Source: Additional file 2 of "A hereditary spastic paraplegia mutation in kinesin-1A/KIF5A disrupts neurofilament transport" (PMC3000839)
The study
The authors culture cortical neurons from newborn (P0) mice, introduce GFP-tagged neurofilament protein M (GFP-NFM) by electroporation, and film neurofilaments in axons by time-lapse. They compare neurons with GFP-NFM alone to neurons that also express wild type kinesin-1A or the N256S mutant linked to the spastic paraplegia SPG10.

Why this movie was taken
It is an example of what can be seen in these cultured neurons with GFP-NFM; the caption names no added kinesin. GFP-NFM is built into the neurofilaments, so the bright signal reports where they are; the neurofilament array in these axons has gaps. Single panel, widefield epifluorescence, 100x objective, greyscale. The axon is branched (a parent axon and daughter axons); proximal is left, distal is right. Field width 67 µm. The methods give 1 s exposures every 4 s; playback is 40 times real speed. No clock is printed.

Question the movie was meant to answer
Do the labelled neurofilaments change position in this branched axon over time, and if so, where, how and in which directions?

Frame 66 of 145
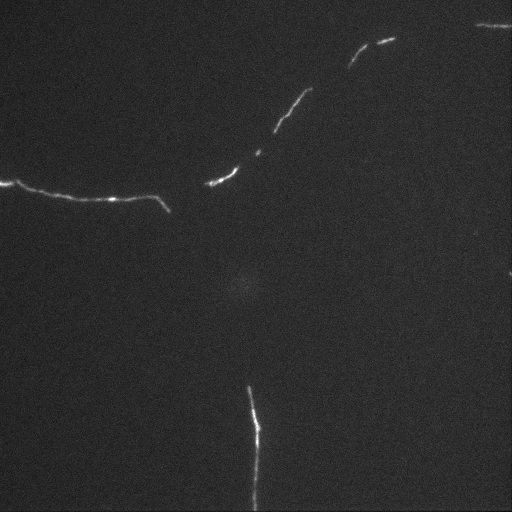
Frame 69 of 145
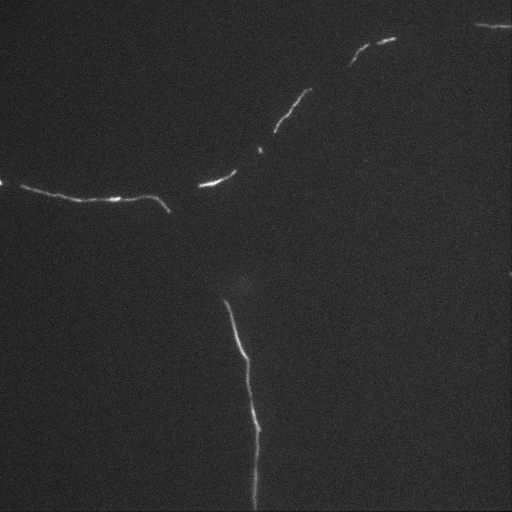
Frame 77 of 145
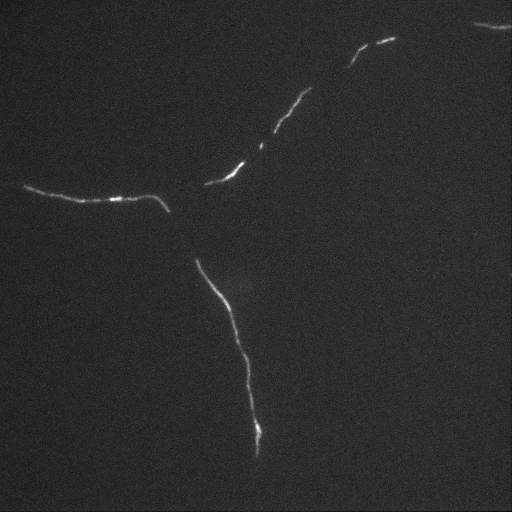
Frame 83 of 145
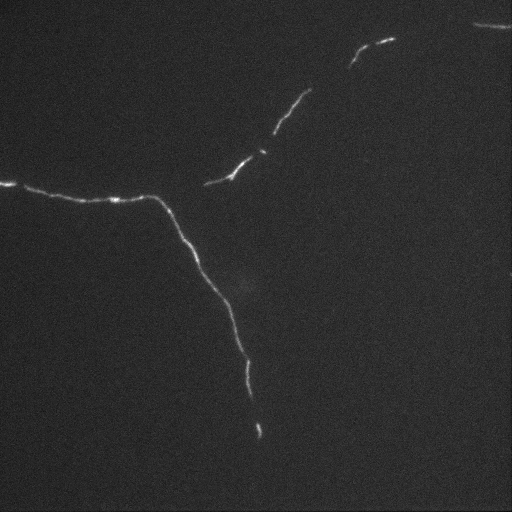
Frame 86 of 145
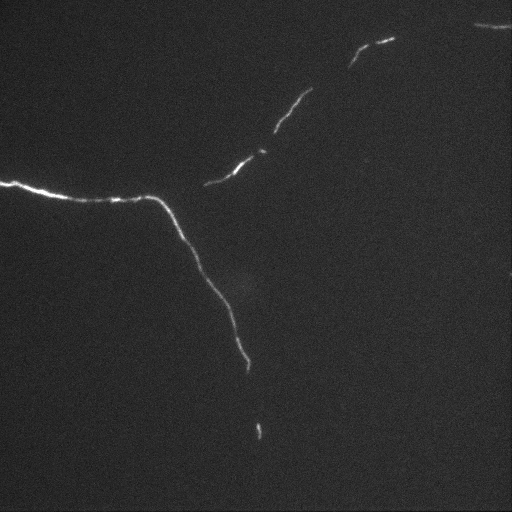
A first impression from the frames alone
A sub-micron filament swivels at a probable second fork before leaving on one route. The frames show a filament under about 1 µm long staying near one site for roughly 150 s while its orientation changes repeatedly. It then leaves along a line that diverges from its paused neighbours. Established: neurofilaments move along microtubule tracks. Inference: motors on tracks to different branches may pull a filament too short to be held in line, so the swivelling could be branch choice in progress. Branch choice by single neurofilaments is not addressed in the background.

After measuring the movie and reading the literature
A short neurofilament tries both branches before leaving
At one fork in one nerve fibre, a single neurofilament about 1 µm long spent nearly three minutes turning and shuttling, reaching into both branches, before it left down one of them.

What could not be tested comes first. There is one filament at one fork, no membrane, microtubule or motor label, and four seconds between frames. The first reader's own test, that angles should cluster on the two exit lines, was not met: the histogram is broad.

Neurofilaments travel along axons in bouts, and at a fork each must end up in one daughter. Here a piece about 0.9 µm long leaves the bunched filaments at frames 58-61, stays at one site for about 164 s and then departs lower-right. Its angle spread is 52° during the stay and 14° afterwards. Paused later in unbranched axon, the same filament varies by 3-7°; a short piece in the lower daughter varies by 4° over 54 frames. A fixed dot rules out drift of this size.

The site is a real fork. The short filament goes from the parent side to the lower-right line, and the long filament waiting on the upper arm later retreats through the same place into the bunch. A crossing axon would not allow both.

The swivelling is ordered. Position predicts angle in held-out time blocks to 11°, against 45° by chance. Steps are six times larger along the filament than across it, and lengthwise in 28-32 of 40 steps depending on which frame's angle is used. So it mostly slides from one alignment to another rather than spinning in place. It enters the lower-right arm in five frames (62, 75, 84, 99, 101) and the upper arm in two (73, 77), with two changes between daughters that show no visit to the parent side.

Other measurements urge caution. Displacement levels off with time and 28 of 39 successive steps reverse, as expected for confined diffusion as well as for back-and-forth transport. A narrow fork could also favour lengthwise diffusion. I put lengthwise sampling of both daughters at 0.75, and opposing motors as its cause at 0.45. Whether it is a choice, and whether the ends swap, are untested.

The source legend says filaments move between parent and daughters. Neither the passages read nor Figures 2-7 show dwelling or reorientation at a fork. The nearest paper opened describes vesicles that pause at an axon branch and later leave in any direction; neurofilament shuttling is also known. What is left as new is one neurofilament whose orientation and repeated entries into both daughters can be followed. Two relevant neurofilament papers were unavailable, and no other movie had a usable case. Faster imaging of many short filaments at labelled forks would separate motors from diffusion.

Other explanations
1. Passive diffusion confined by the fork walls and arm mouths (about 0.2). For: MSD flattens, 28 of 39 successive steps reverse, most positions lie within 0.3 µm of centre. Against: strong lengthwise bias and entries up to 0.93 µm. A narrow fork could itself make diffusion lengthwise, so this is not excluded.
2. Fixed tether with a swinging end (under 0.05). Against: centroid range 1.8 x 1.6 µm, about twice the length; a swinging rod should step sideways, and steps are lengthwise.
3. Crossing axon rather than a fork (under 0.05). Against: filaments pass from the parent side to each line.
4. Folded piece or out-of-plane tilt (about 0.05). For: dimming at 95-98. Against: size otherwise steady.
5. Drift, splice or display artefact (under 0.02). Against: fixed dot and neighbouring filament stable; frame differences even.

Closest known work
Nearest opened: PMC11234195: synaptic vesicle precursors at a C. elegans axon branch turn in, pause or go straight; paused ones later leave into branch, distal process or toward the cell body. Same: pausing and routing at a fork. Left as new here: a neurofilament rather than a vesicle, with orientation tracked and repeated entries into both daughters by one cargo.
PMC9410771 (opened): neurofilaments fold, unfurl when moving, and sometimes shuttle forward and backward as in a tug-of-war, citing Taylor 2012 and Fenn 2018b. Same: shuttling. Differs: passages read do not treat forks.
PMC6019213 and PMC6005378 (Fenn 2018b, 2018a): attempted, not available; prior description of neurofilament reorientation is therefore unchecked.
PMC10662051 (opened): vesicle reversals by opposing motors; tracks at microtubule junctions discarded.
PMC7873188 (search opening only): vesicles pause at microtubule ends until they switch.

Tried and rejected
Angle clustering on the two exit lines: broad histogram. Hand-drawn track curves: better than chance but 18° residual; replaced by block cross-validation. Swinging-in-place reading: rejected by the lengthwise step bias. Directed long runs within the dwell: not seen, motion is confined and reversing. Drift by registering the upper-right filaments: 1.75 px at frame 97, possibly their own movement, so a fixed dot was used. First crop of the lower short piece missed it, corrected in a check. Automatic search in other movies returned fragments and fixed spots only.

